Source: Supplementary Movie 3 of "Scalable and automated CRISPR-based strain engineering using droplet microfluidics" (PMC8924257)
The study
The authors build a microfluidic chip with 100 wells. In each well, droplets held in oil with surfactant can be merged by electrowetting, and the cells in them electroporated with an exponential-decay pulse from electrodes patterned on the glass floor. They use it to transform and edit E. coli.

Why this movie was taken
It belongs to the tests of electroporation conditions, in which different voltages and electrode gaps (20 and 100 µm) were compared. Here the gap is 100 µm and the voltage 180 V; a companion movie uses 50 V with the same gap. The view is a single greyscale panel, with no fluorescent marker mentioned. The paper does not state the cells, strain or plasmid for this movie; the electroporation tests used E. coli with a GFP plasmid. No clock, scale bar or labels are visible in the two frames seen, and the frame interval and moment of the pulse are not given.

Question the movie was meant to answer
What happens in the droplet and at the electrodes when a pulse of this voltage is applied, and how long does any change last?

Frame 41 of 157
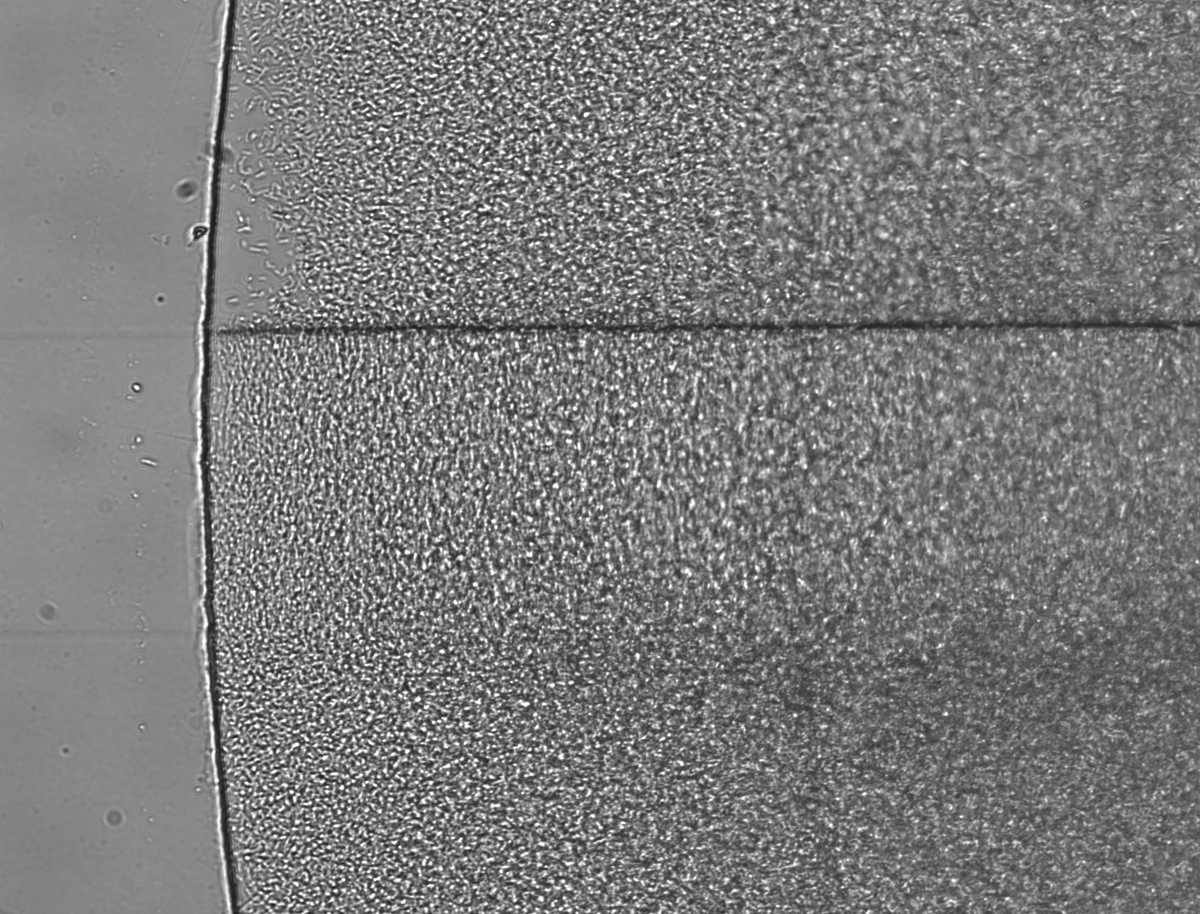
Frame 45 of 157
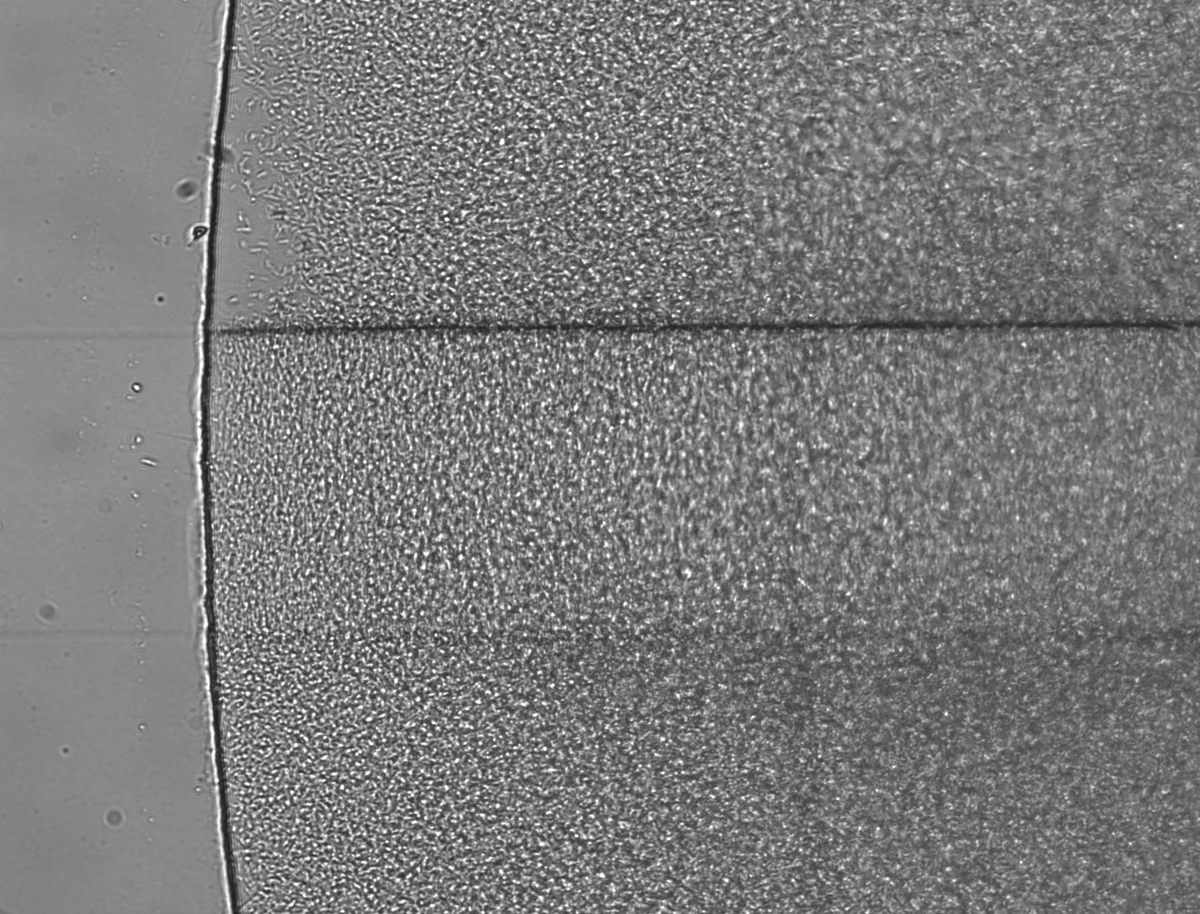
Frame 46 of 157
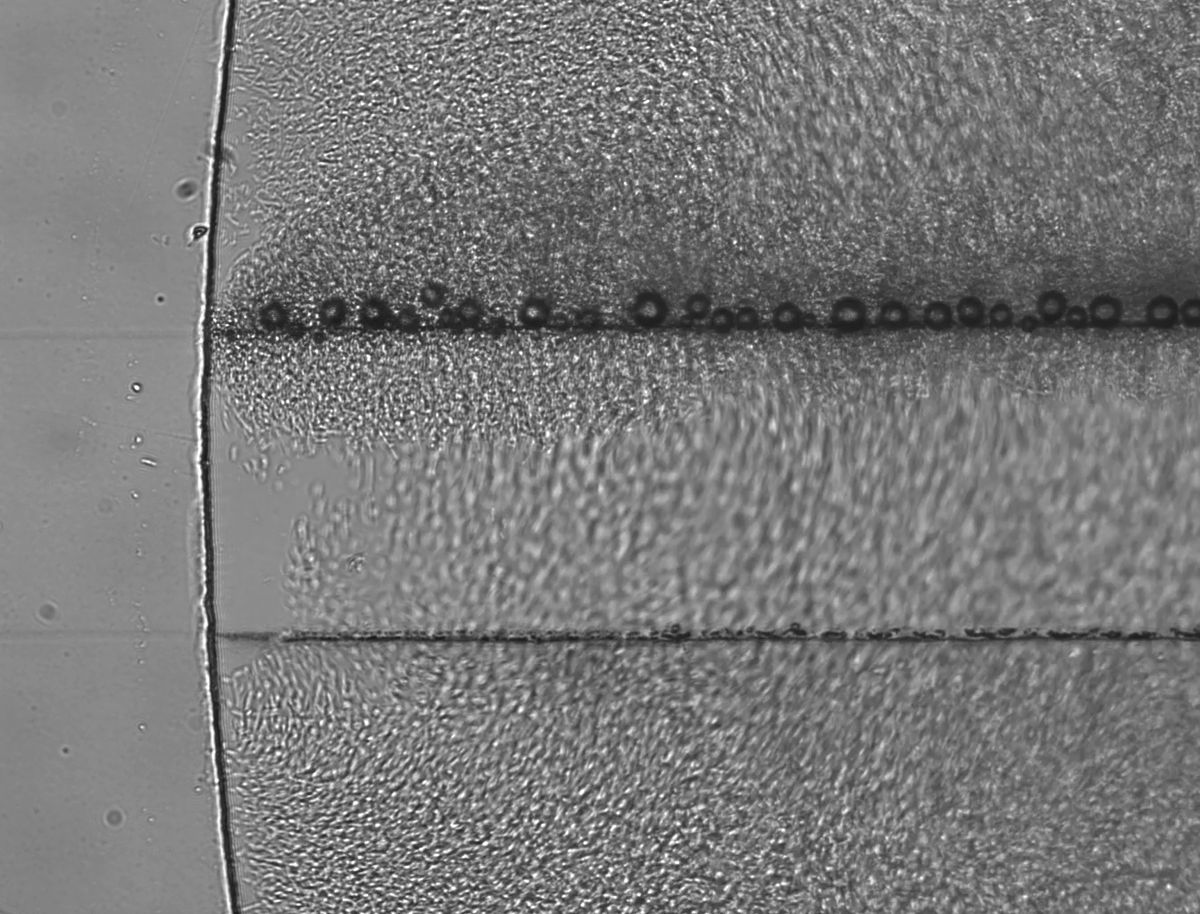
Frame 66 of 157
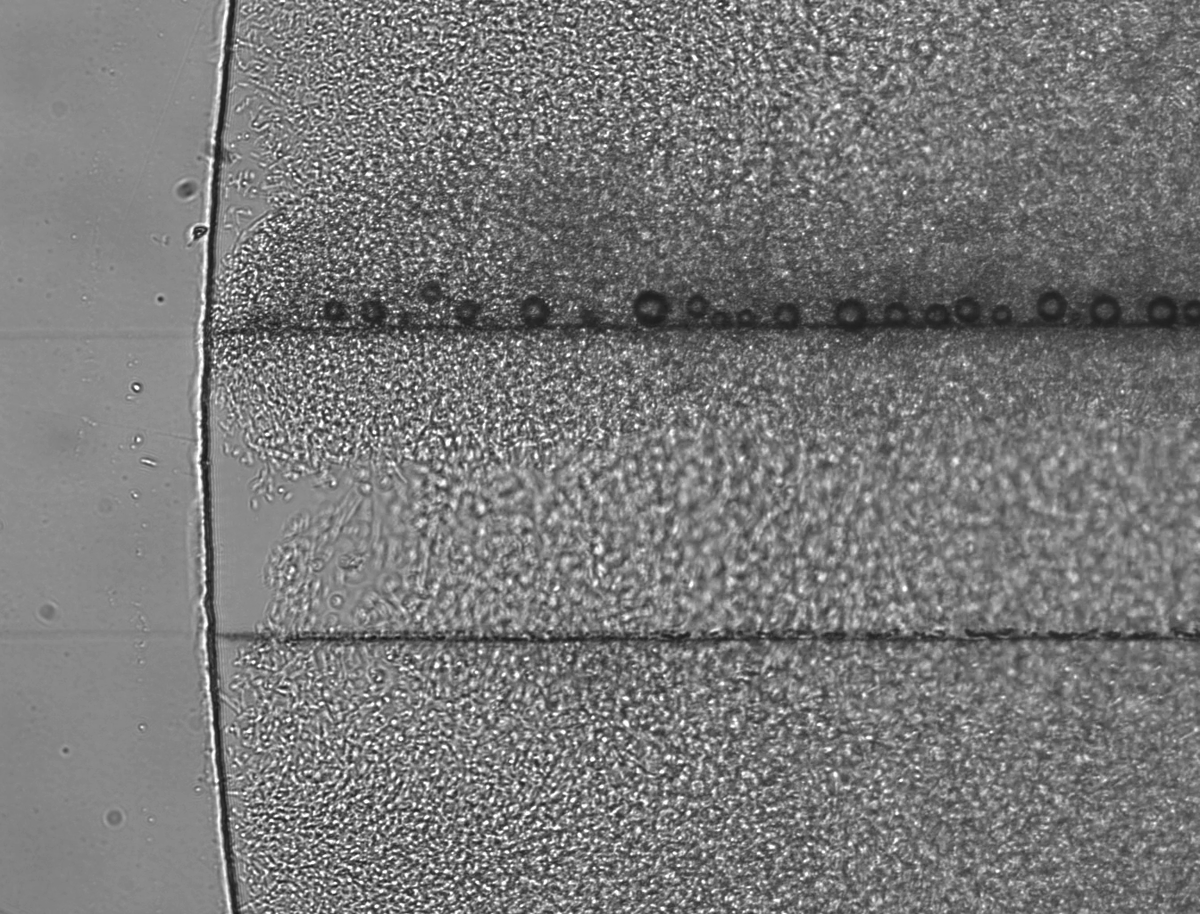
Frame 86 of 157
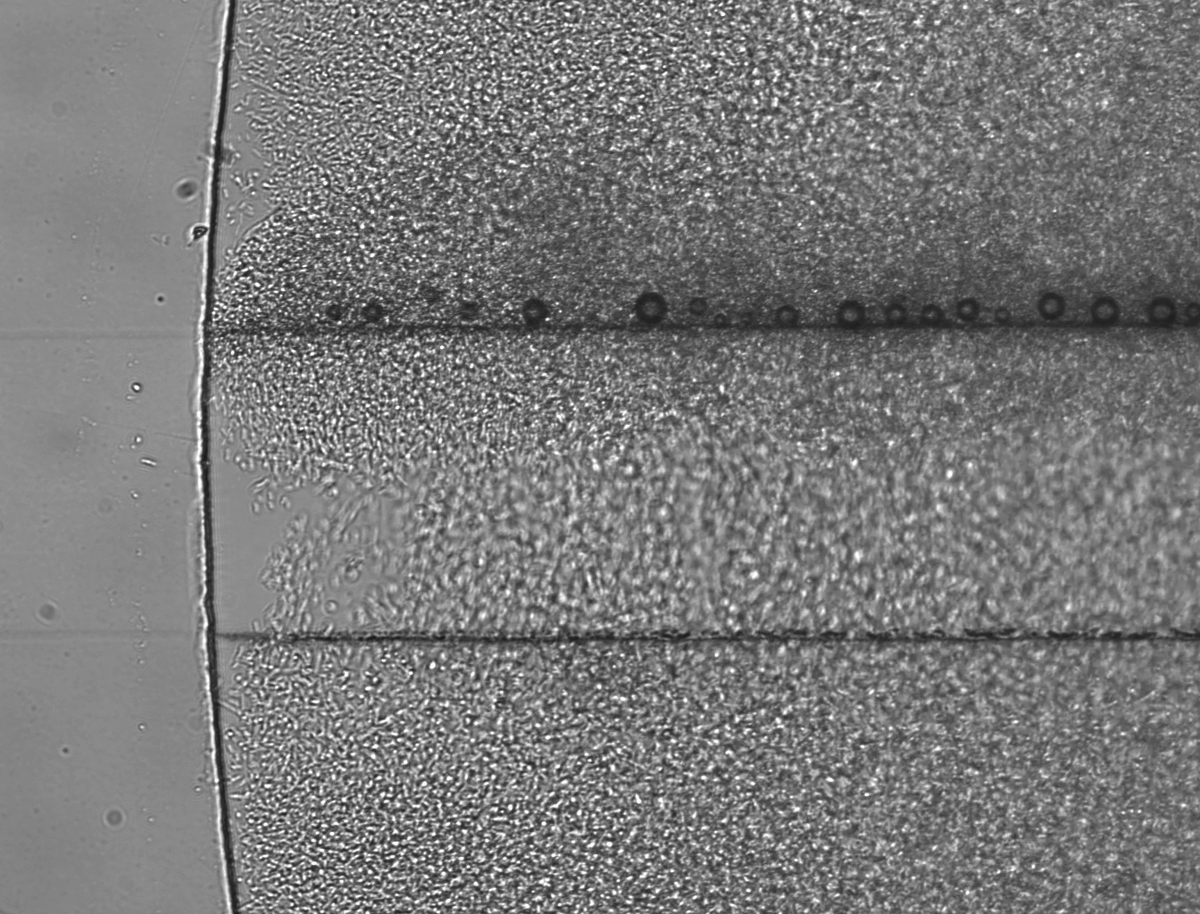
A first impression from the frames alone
Direction and size of the cell displacement fit electrophoresis toward an anode, so the bubbly electrode may not be the cathode. Seen: within one frame cells crowd beside and over the bubble-lined electrode and thin out beside the opposite edge, over tens of micrometres. Known: bacteria are usually negatively charged, with mobilities of order 1e-8 m2/V/s. At the nominal 18 kV/cm this gives roughly 20 µm per millisecond, so a millisecond pulse could do this without invoking flow. Inference: one consistent scenario has an oxygen-evolving anode at the bubbles, with cathodic current at the other edge partly spent reducing the electrode film, which would limit hydrogen there. The other scenario, a bubbly cathode, needs electrically driven flow to overcome electrophoresis. The oblique streaks show some flow also occurs, and the real field and pulse length are unknown.

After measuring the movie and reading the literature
Pulse sweeps bacteria toward the bubbling positive electrode
In both pulses filmed, bacteria shift tens of micrometres away from the grounded electrode and crowd at the bubbling one, which the paper labels positive; this fits negatively charged cells being pulled by the field, though that cause was not tested.

Bacteria carry negative charge, so a strong field should drag them toward the positive electrode. The first reader used this to guess that the bubble-lined electrode is the anode. That is right, and the paper already says so: 'bubbles at the anodes' in the text, '+' and 'GND' boxes on frames of this very movie in SI Fig. 1. What remains untested is the cause of the cell movement. There were no neutral beads, no recorded polarity reversal, and the motion falls inside one frame.

The movement itself is real, in 2 of 2 pulses filmed. At 180 V it happens between frames 45 and 46. The anode side darkens and the cathode half of the gap clears in 10 of 10 column blocks. Near the droplet edge a cell-free patch 45-50 µm tall appears. Treating brightness as a rough cell count, the shift is 70-80 µm. The slow motion left afterwards runs away from the anode, so it did not gather the cells.

The 50 V movie is the best control. Its strips alternate, and the cathode half of a gap loses more than the anode half in 27 of 27 gap-blocks, in mirror image about the strips; bubble-lined strips darken in 16 of 18. Droplet drift cannot do this, and dielectrophoresis should not tell the polarities apart. A circulating flow tied to the electrodes remains possible. Cathode strips themselves clear in only 5 of 18 blocks there, unlike at 180 V.

Electrophoresis as the main mover is inference, at 80%. The expected size, up to 90 µm for a 5 ms decay, rests on an assumed mobility and benchtop settings. Cathode edges gain a lasting dark line, as reduced ITO would; anode edges at 50 V stay darker too, but less.

Electrophoretic gathering of bacteria in microdevices is known (PMC6189965). New here is only the setting and the size of the jump, visible in SI Fig. 1 but not described in what I read. It implies uneven cell positions after the pulse; effects on survival or transformation were not measured.

One side finding is more doubtful. The 'before' frames at 180 V look as if a reversed pulse had come earlier: rods already aligned, a dark upper edge, cells denser at the lower edge in 10 of 10 blocks. But cells are also denser at the upper edge in 8 of 10, and the mirror-image match is weak near the droplet edge. I give it 35%.

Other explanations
1. Bubbly cathode, with flow overcoming electrophoresis: contradicted by the printed polarity. 3%. The wiring itself is not shown, so a labelling error is the residual.
2. Electrically driven flow (electro-osmosis with return flow, electrothermal) as main mover. For: oblique streaks in frame 46; the field is non-uniform; a flow tied to the electrode array could also be mirror-symmetric, so Movie 2 does not exclude it. Against: a closed circulation of fluid should not by itself concentrate cells through the depth, and the flow left afterwards is slow and directed away from the anode. Needs neutral beads; 13%.
3. Dielectrophoresis: blind to polarity, so anode and cathode halves should match; they differ in 27 of 27 gap-blocks. Under 3%.
4. Bubble growth: bubbles push outward while cells gather. In Movie 2's leftmost, bubble-poor block the cathode half-gaps still clear in 3 of 3 gaps, but anode strips there rise above threshold in 0 of 2. 3%.
5. Lysis near the cathode: could add to clearing, cannot make the crowding. Minor.
6. Focus, lamp, splice: oil background unchanged, frames continuous apart from the pulse; regional focus change contributes to texture only.

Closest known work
Nearest: PMC6189965 (opened passages): bacteria pulled electrophoretically onto a membrane in a microchannel, then lysed electrically. Same: field moves negatively charged bacteria. Differs: 20-60 V for 5 min with flow. Left as new: only the setting, one electroporation pulse between coplanar ITO strips, and the size of the shift.
PMC8924257 (source, opened): same movies, anode bubbles stated, cell motion not discussed.
PMC4677314 (opened passages): interdigitated electroporation chip, acid at anode and base at cathode, bubbles with longer pulses; mammalian cells; no cell migration in the passages read.
PMC4543935 (opened passages): DC electrokinetic patterning of particles in droplets; low voltage.
PMC10895603 (opened passages): cathodic darkening of ITO.
PMC4759816, PMC11279304, PMC5415820: search hits only, not opened.

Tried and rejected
Velocity during the pulse: not measurable, correlation about 0.2. Voltage scaling (expected 3.6x for equal pulse length): not claimed; 50 V estimates run from 12 to 61 µm with baseline and column, and post-pulse absorbance falls below the oil level. Texture drop as pure cell loss: rejected, defocus contributes. Clearing over cathode strips as a general effect: rejected, 10 of 10 blocks in the main movie but 5 of 18 in Movie 2. Reversed earlier pulse as about even: lowered after the mirror test. Lamp, drift, splice: rejected.

